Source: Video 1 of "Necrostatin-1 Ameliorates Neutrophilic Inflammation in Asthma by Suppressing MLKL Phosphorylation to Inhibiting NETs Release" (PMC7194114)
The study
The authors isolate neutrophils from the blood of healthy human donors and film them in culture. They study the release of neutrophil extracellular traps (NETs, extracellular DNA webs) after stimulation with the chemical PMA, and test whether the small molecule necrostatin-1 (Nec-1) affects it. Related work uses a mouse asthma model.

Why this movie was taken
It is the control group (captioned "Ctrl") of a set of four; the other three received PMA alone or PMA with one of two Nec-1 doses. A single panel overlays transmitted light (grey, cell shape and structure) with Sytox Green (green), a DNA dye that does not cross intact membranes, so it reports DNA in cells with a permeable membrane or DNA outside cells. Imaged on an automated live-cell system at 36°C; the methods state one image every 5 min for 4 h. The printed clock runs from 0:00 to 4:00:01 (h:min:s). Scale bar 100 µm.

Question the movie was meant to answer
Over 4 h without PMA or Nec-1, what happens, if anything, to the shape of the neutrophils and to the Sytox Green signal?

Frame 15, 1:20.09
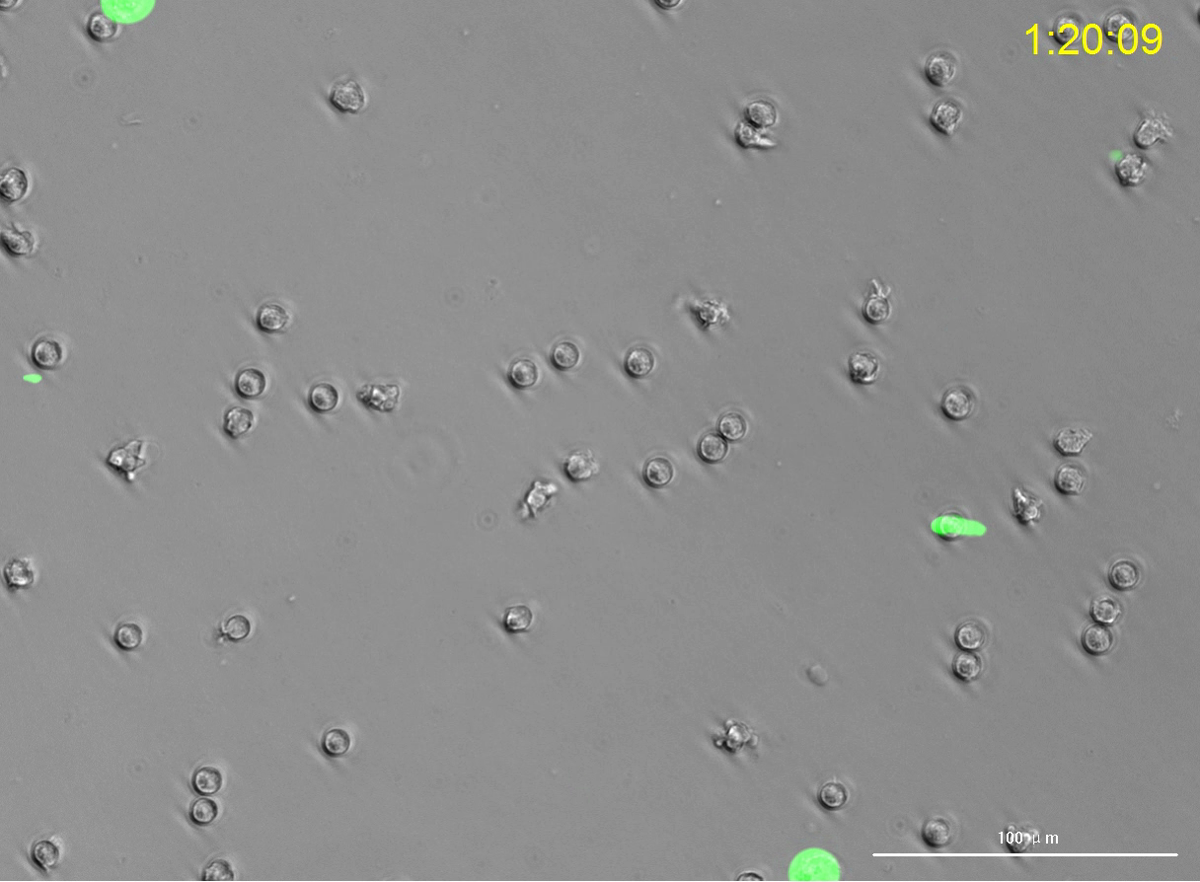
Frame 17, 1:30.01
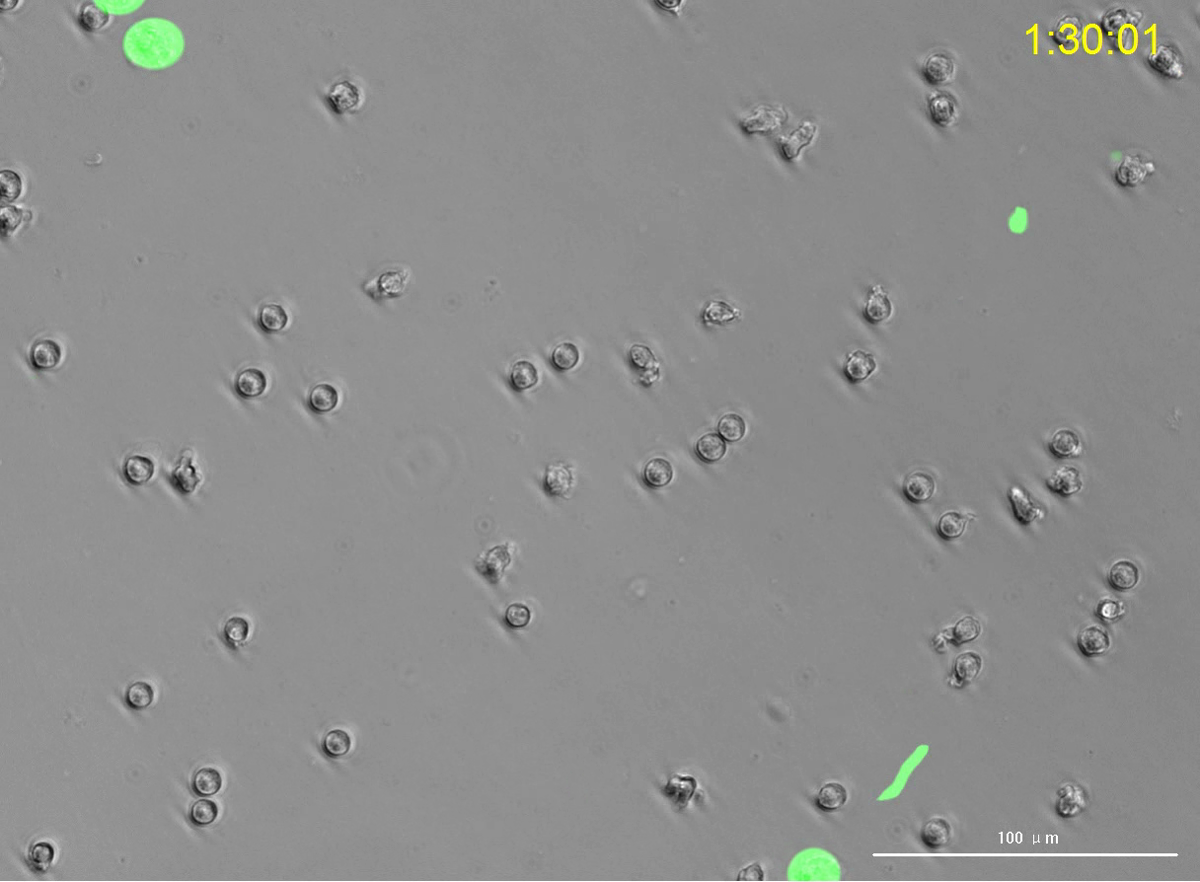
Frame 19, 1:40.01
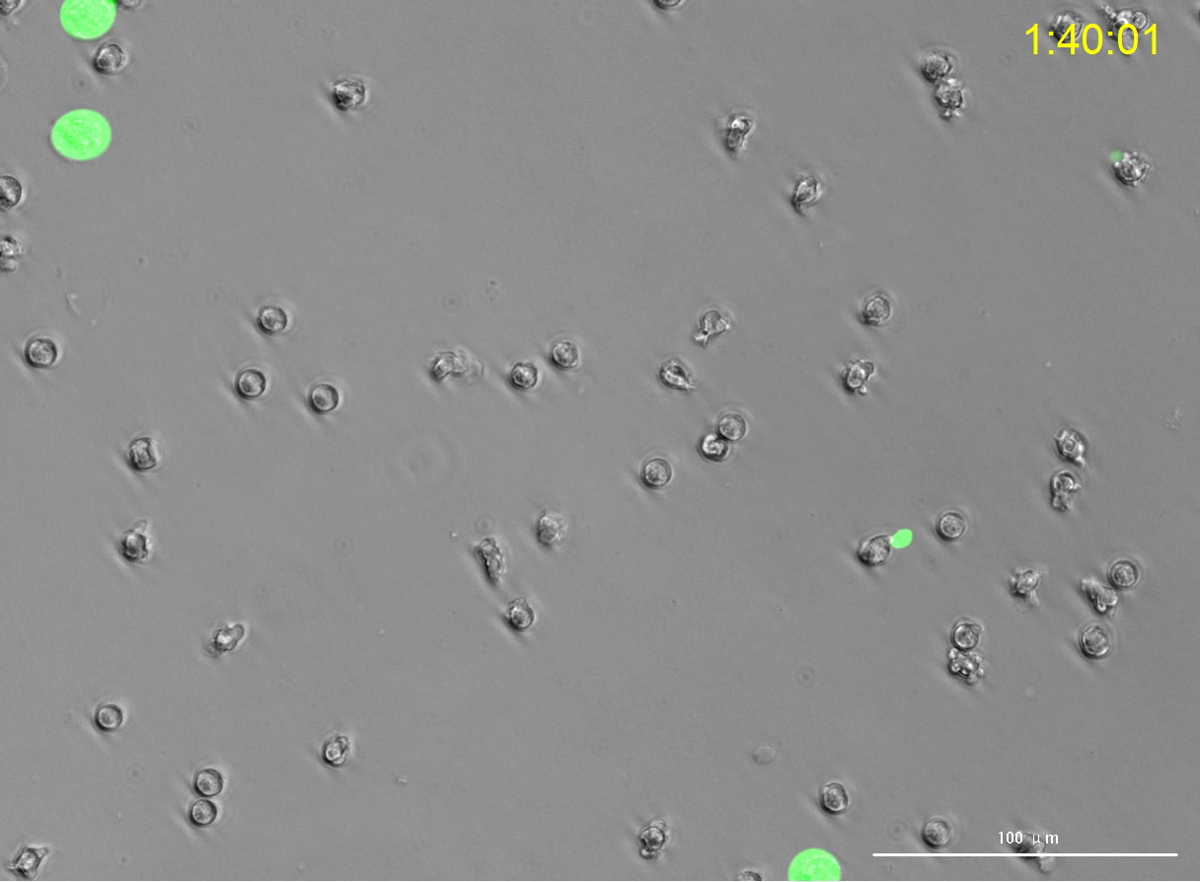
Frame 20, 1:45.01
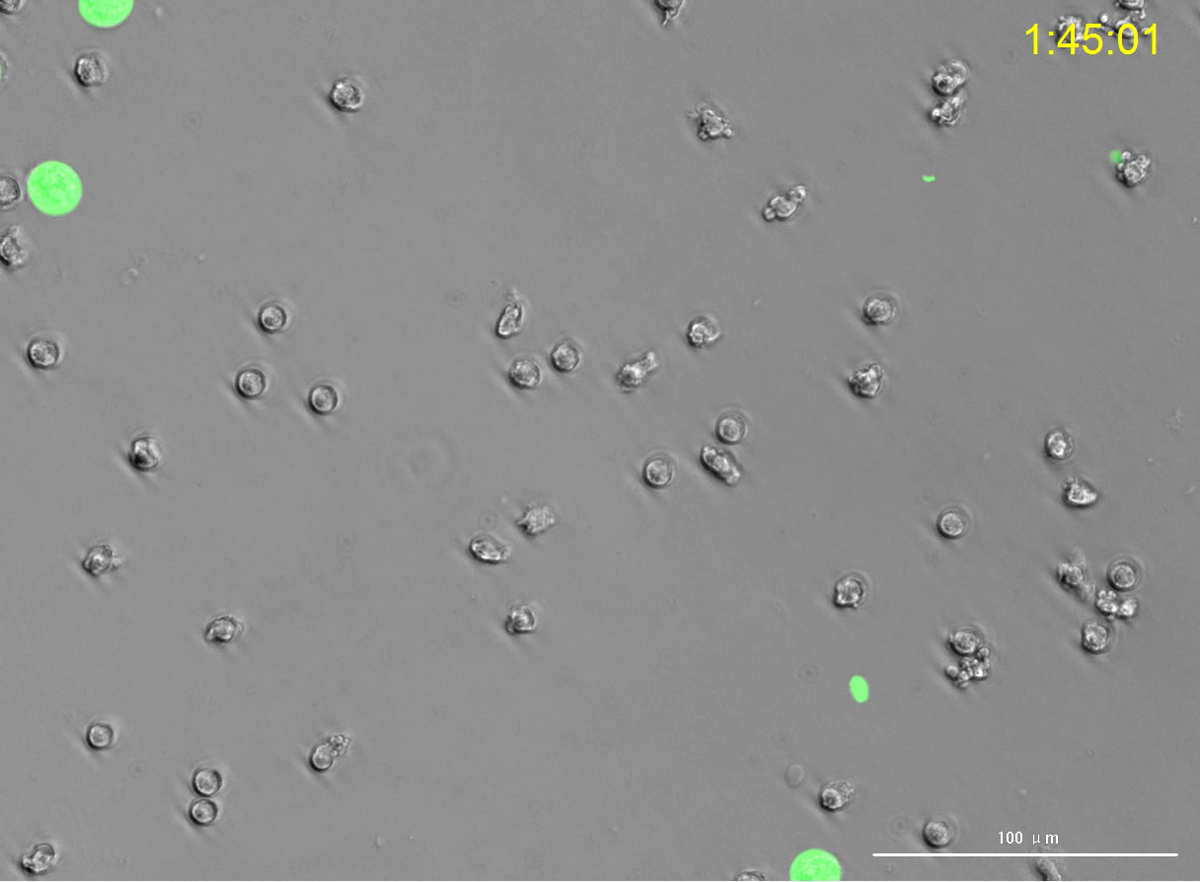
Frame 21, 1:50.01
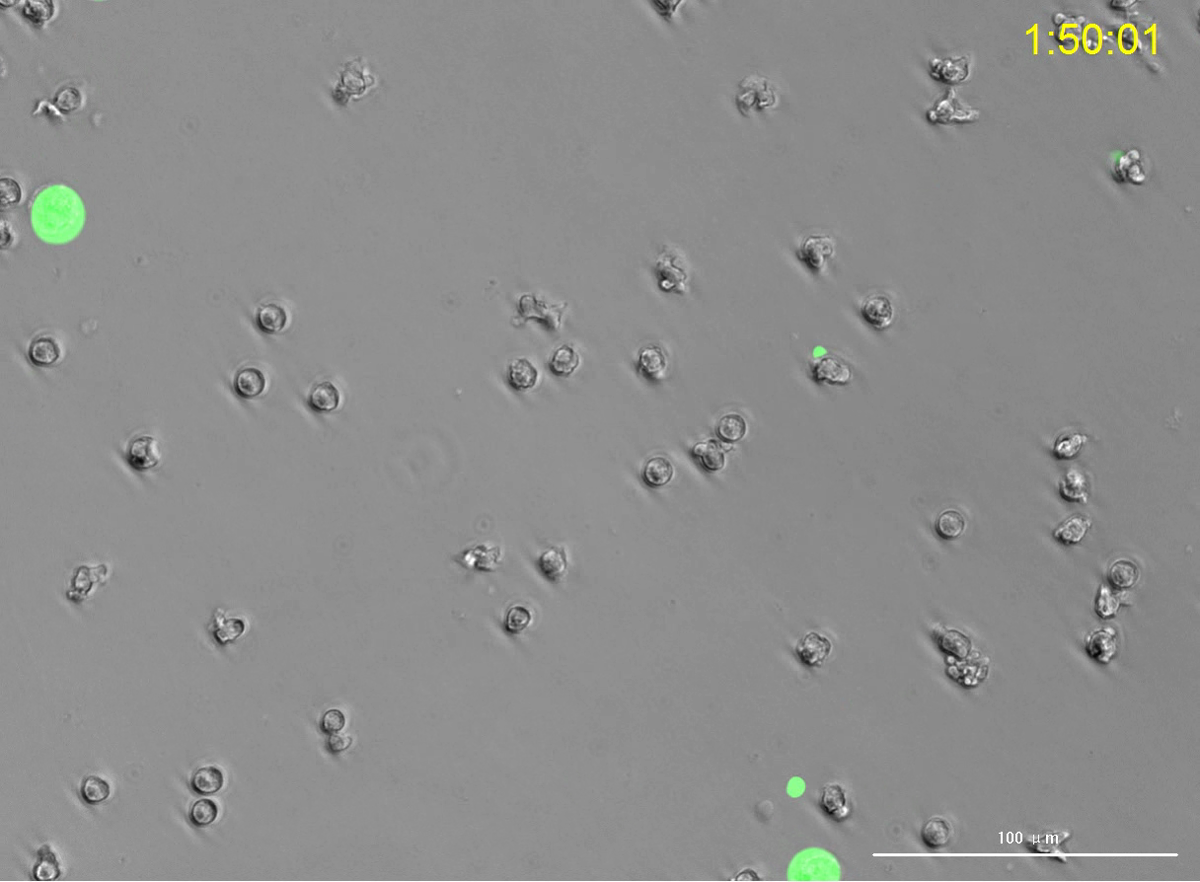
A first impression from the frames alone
A recurring one-way sequence: activation, multi-lobed bleb rosette, compaction, then a lasting quiet sphere that excludes Sytox Green. Seen: three neighbouring neutrophils go through nearly the same sequence at different clock times. The left-centre cell is smooth until about 2:00, a rosette of round lobes at 2:15-2:25, compact at 2:30, a sphere with small particles at 2:40-2:45, and round from 2:50 to 4:00. The crawler right of the trio is lobed at 2:45-3:05, compact at 3:10, and a sphere from 3:20 to the end. The many-armed cell is lobed or armed at 1:05-1:20 and probably round from 1:25-1:30 on. Each transition takes well under an hour, and none of the three visibly crawls again. Early in the movie, by contrast, ruffled cells switched on and off freely. Inference: heavy blebbing may mark a commitment step, either to early apoptosis with an intact membrane or to a refractory state after vesicle shedding. If so, the control cells have a non-NET endpoint that a Sytox count cannot see.

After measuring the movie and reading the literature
Untreated neutrophils bubble, then become quiet spheres
In one untreated control movie, eight neutrophils bubbled into lobes and then settled into quiet spheres without visible green dye, and none of the eight was seen to crawl again; this resembles early cell suicide (apoptosis), but no death marker was used.

What decides the cause is missing: there is no death marker, no inhibitor, no second control movie and no long follow-up. What follows is a sequence of shapes, with cause inferred.

In this one control movie, all three neutrophils named by the first reader become clusters of lobes, draw together and end as quiet spheres, in a field that does not drift. I found five further cases, making eight. Continuity is good in four; in the other four another cell touches or overlaps near the change. Beads appear around three of the eight. The most informative cell forms a rosette, is ringed by beads, extends beaded threads, and becomes a smooth sphere.

Is it one-way? None of the eight restarted in about 71 cell-intervals. Of 32 smooth spheres present at 1:05, 31 left that state, about 0.1 per interval, so about seven restarts were expected. In the four best-tracked cells alone it is none in 31, with about three expected, which is weak. Scoring was by eye and intervals are not independent. A forward search for newly appearing spheres found no restart after an observed rosette, though it misses some spheres.

Several measurements go against a clean one-way step. Cell C was dented again after rounding, cell A stays wrinkled, some conversions take about an hour or more, and at least two lobed cells never finish. I did not score every lobed cell, so the fraction that converts is unknown and a rosette is not shown to commit a cell. Diameter could not be measured reliably. Eleven of eleven spheres checked show no green, but the overlay is floored with background exactly zero, so this means only below display threshold.

The likeliest explanation is early apoptosis with an intact membrane. Blebbing, then threads and beads, then vesicles is the published order in other leukocytes, and the paper's untreated neutrophils are about 60% annexin V positive and PI negative at 18 hours. The early timing is against it, unless isolation or imaging stress sped it up. A living refractory state is possible but not favoured. An early NET stage fits poorly with the PMA crops examined, where cells swell into large pale spheres and often turn green.

The paper's live-imaging figure reports thumbnails and a flat control Sytox curve; the passages read do not describe this behaviour. The result is modest: a control flat by Sytox contains a probable, untested, non-NET death pathway.

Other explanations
(1) Living activation blebbing followed by detachment and a rounded, perhaps refractory, state: about 23%. For: nearly all cells activate (31 of 32), many stay lobed, and simple ruffled cells round up and restart. Against: beaded threads in I, long inertness in C. (2) Pre-lytic NETosis or necroptosis stage: about 8%. For: green-negative round cells precede nuclear Sytox in PMA movies. Against: in the crops viewed PMA cells spread and swell into large pale spheres without a rosette; control spheres are small and refractile. (3) Tracking error or survivor selection as the whole explanation: about 9%. Four of 8 cases had contacts near the change; A, I, crawler and K argue against it, as does the forward search. (4) Handling, light or temperature stress as trigger: compatible with 1 or apoptosis, not testable without an unimaged control.

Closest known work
Nearest paper opened: PMC4490561 (passages): apoptotic monocytes make beads-on-a-string protrusions that shear into apoptotic bodies; T cells bleb, form apoptopodia, then separate bodies. Same: blebs, beaded threads, vesicles. Differs: other cell types with established apoptosis, against unmarked, untreated neutrophils here. What is left as new is small: per-cell timing in 8 control neutrophils and no restart in those 8. Abstracts only: PMC11706505 (untreated human neutrophils typically undergo apoptosis within 24 h); PMC3017075 (caspase inhibition blocks neutrophil apoptosis); PMC5423591 (3 h live imaging of NETosis inducers, control morphology unchecked). PMC7132277 could not be opened, so the vesicle-shedding NETosis rival was not checked in print.

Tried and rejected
Local-contrast segmentation with solidity did not separate spheres from lobed cells. Automatic rim diameter was too noisy (naive 9.25 sd 1.32 um; one visible cell misfitted at 5.88 um), so neither shrinkage nor swelling is claimed. Template detection misses clear spheres such as C and I, so it is a search aid, not a count. Strips centred on final spheres alone select survivors and were not accepted as proof of irreversibility. Cell H was excluded as a likely visitor at f19-21. F, G and N were not counted.

